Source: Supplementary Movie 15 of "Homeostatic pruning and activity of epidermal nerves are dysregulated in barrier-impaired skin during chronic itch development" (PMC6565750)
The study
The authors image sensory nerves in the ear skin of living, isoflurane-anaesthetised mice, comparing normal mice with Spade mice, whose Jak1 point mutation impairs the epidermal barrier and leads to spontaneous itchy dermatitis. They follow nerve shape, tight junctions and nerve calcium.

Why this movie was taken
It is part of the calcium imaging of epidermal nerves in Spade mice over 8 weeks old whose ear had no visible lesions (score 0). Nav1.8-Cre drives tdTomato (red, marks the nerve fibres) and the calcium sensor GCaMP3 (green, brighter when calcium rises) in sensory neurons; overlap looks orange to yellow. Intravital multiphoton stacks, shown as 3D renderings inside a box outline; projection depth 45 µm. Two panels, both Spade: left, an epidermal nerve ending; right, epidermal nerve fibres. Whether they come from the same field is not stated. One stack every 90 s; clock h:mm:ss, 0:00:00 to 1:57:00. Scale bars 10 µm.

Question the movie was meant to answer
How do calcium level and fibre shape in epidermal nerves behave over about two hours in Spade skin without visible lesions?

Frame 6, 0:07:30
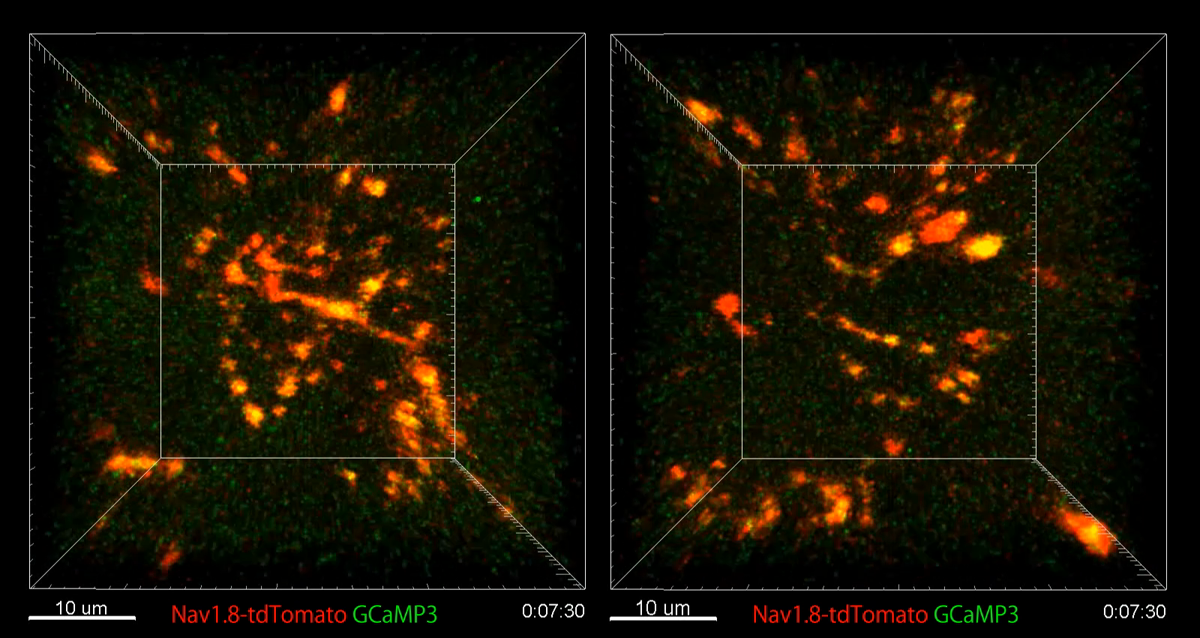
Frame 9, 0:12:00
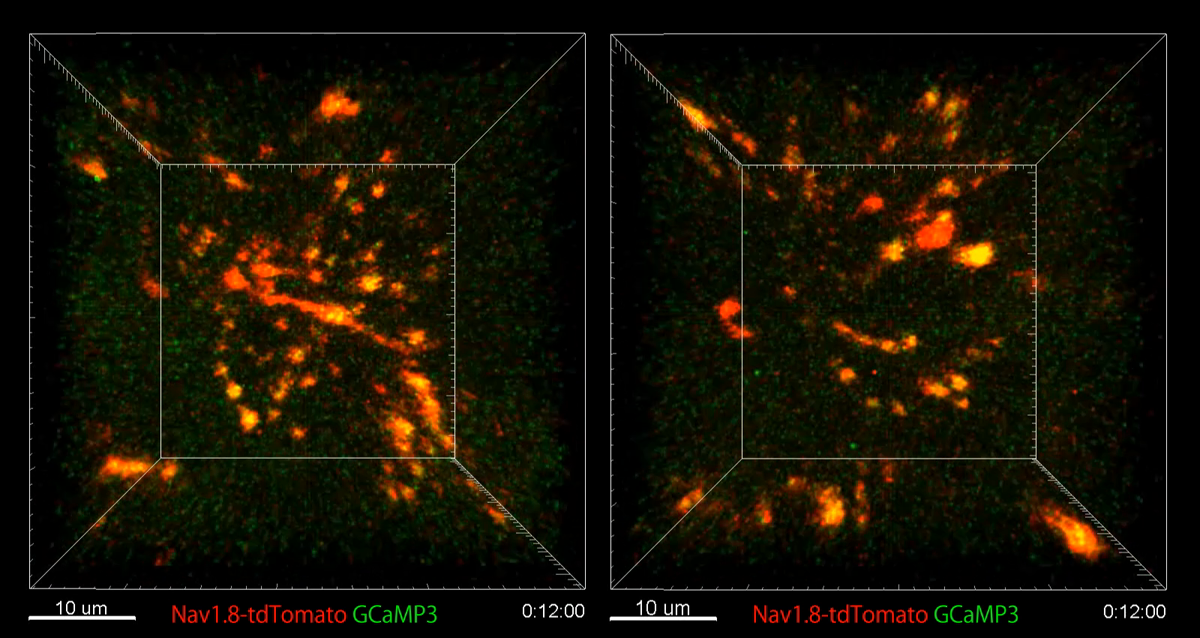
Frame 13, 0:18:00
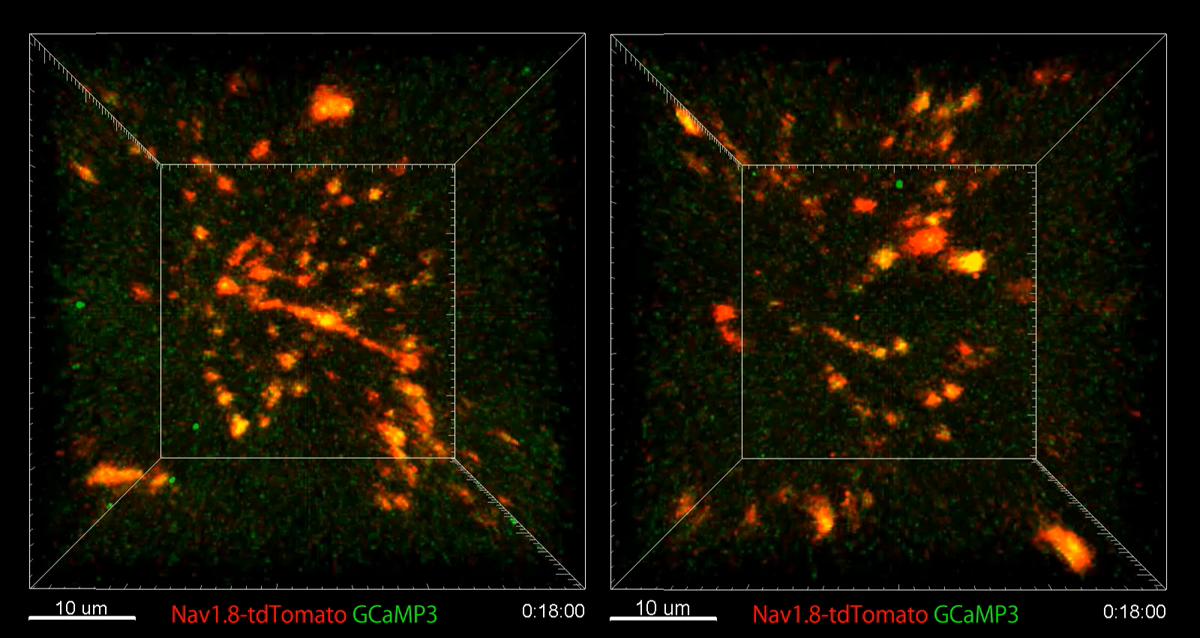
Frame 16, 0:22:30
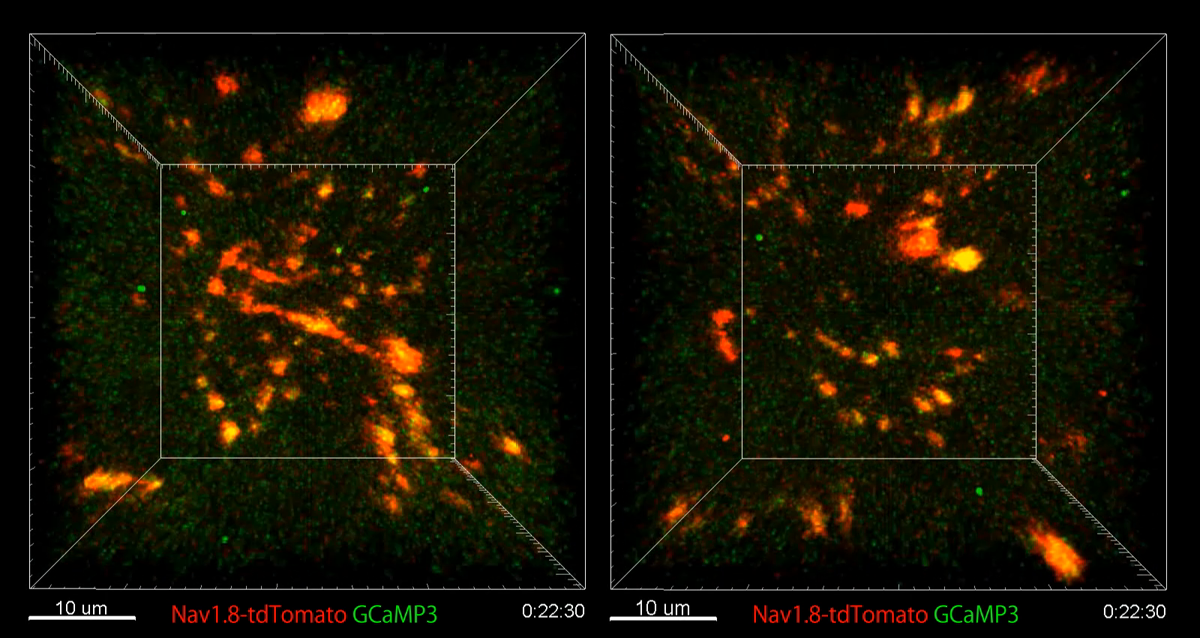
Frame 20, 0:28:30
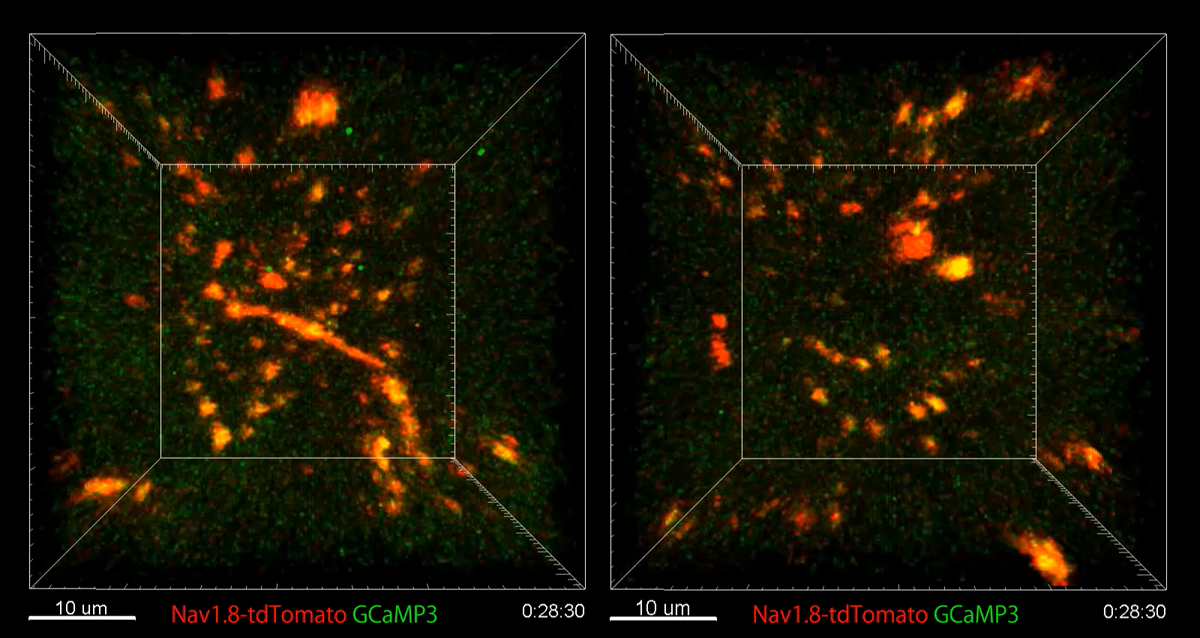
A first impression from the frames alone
Calcium rises in the ending may be a slow, roughly 6-minute rhythm that stops before the end. Frames and earlier notes: GCaMP3 peaks relative to tdTomato at about 0:07:30, 0:15:00, 0:21:00, 0:28:30, 0:34:30 and 0:42:00, so the first six are 6-7.5 min apart. Later intervals are mostly 3-7.5 min, with one of about 12 min, and no comparable rise follows 1:40:30. The notes call the timing irregular, but the early spacing looks quasi-periodic. Inference: this could be a slow intrinsic calcium cycle (store release, mitochondria, pump or energy cycling) or a slow local drive such as keratinocyte calcium/ATP or vasomotion under anaesthesia, rather than random firing. Caveats: 90 s sampling could alias faster activity, and some early peaks are only 10-30%.

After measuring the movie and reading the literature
Nerve-ending calcium flashes without a proven rhythm
One nerve ending in itch-prone mouse skin flashed with calcium 17 times in two hours while the measured neighbours stayed steady, but the flashes were no more regular than chance, and the apparent six-minute beat came from skipping some flashes and mixing parts of the ending.

The first reader saw calcium rises in one epidermal nerve ending of a Spade mouse and proposed a slow beat of about six minutes that stops before the end. The rises are real. The beat is not supported, and its cause cannot be tested from this movie: that needs volumes every few seconds, a keratinocyte calcium signal and blockers.

Following the shaft through its drift, I counted 17 rises of 22-92% above background; 13 of the 17 last one 90-second frame. Four control regions, including the whole right panel, had none. Shaft green does not follow its own red or its area, although red clipping weakens that check. Movie 14's Spade panel is a wider rendering of the same recording. There, the large clusters in step with the shaft sit on this ending, and it can be seen to flash at the same frames. Flicker and a field-wide drive are therefore unlikely. This is one ending in one animal.

As listed, the early peaks are strikingly regular (p = 0.001). But the list skips shaft rises at 18:00 and 25:30 and includes 42:00, when bulb and short fibre rise and the shaft does not. With all events included, early shaft intervals are 7.5, 3, 3, 4.5, 3 and 4.5 minutes and no longer differ from chance (p = 0.22). All 16 shaft intervals give a coefficient of variation of 0.52 (p = 0.24); autocorrelation and spectrum agree.

Some results lean the other way. Several thresholds and subsets give p of 0.11-0.15 towards regularity. The whole-movie test has 93% power at a true variation of 30% but 50% at 40%, and the early window is weaker. A tight clock is excluded; a loose one is not. Events at the sampling limit may also be aliased.

Nor does the ending clearly stop. The shaft is quiet after 1:40:30 (p = 0.019, but 0.65 for such a gap anywhere), while short fibre and bulb still rise at frames 72, 74 and 76.

The authors already call this ending oscillating; Figure 6b marks rises at my frames 40, 44 and 49. Figure 5f plots another Spade branch, which I recovered from Movie 13. Figure 7 and Supplementary Figure 5 give no timing. What remains is detail: 5 of 17 shaft events lack a bulb event and 3 of 15 bulb events lack a shaft event, so the two are only partly coupled.

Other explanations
1) Loosely periodic intrinsic cycle (stores, mitochondria, pumps): about 0.15. For: local to one ending, weak lean to regularity in several variants. Against: no test significant; mechanism untested. 
2) Field-wide drive (vasomotion, anaesthesia, broad keratinocyte wave): about 0.03. Against: four control ROIs and the wider Movie 14 field do not co-vary. A very local keratinocyte signal cannot be tested, as keratinocytes are unlabelled. 
3) Motion, focus or rendering artefact: about 0.02. Against: flat controls, no relation to red or mask area, same events in a second rendering. A side branch crosses mid-shaft at frames 32 and 61-68, so that ROI is less clean. 
4) Pre-pruning calcium as in Movie 13: about 0.05 as the whole cause. For: the paper reports repetitive rises 6-90 min before pruning. Against: no sustained rise or fragmentation of the shaft by frame 79; later pruning cannot be seen.

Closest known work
Nearest: PMC6565750 (opened; source). Same ending, its repeated rises called oscillation and shown in Fig. 6b. What is left as new is only detail: an event list, a negative regularity test, localisation in Movie 14, and partial bulb-shaft coupling. 
PMC11017743 (opened in part): spontaneous transients in DRG cell bodies of inflamed mice at 3.65 Hz; notes that slow sampling misses low-frequency firing. Somata, not endings. 
PMC6927941 (opened in part): spontaneous slow oscillations in striatal neurons, 1.27 mHz (about 13 min apart), in TTX and store-operated; different cell and slower. 
PMC4061854 (not opened, search abstract only): slow calcium waves in cultured growth cones. 
Eight searches returned no other intravital record of rhythmic calcium in intraepidermal endings.

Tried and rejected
G/R ratio: rejected, red is clipped in about half of shaft pixels. Fixed-tile transient scan: rejected, it found nothing in Movie 15 where events are visible (drift) and many hits in dim Movie 12 control (52 of 85 tiles with two or more), which I take as noise but which means absence in Movie 12 is not shown. Event-triggered z map in Movie 14: no cluster at z > 4, against the localisation claim on its face; I take it as insensitive because the events inflate its own denominator, and rely on the correlation map and viewing. Autocorrelation as a main test: only about 10% power once timing jitter reaches one frame. Lag scan: some off-lag areas are not small (bulb, lag 5: 143 px > 0.5), but lag 0 is larger (478 px). One script failed and was rerun; Movie 13 time points are doubled and were halved.

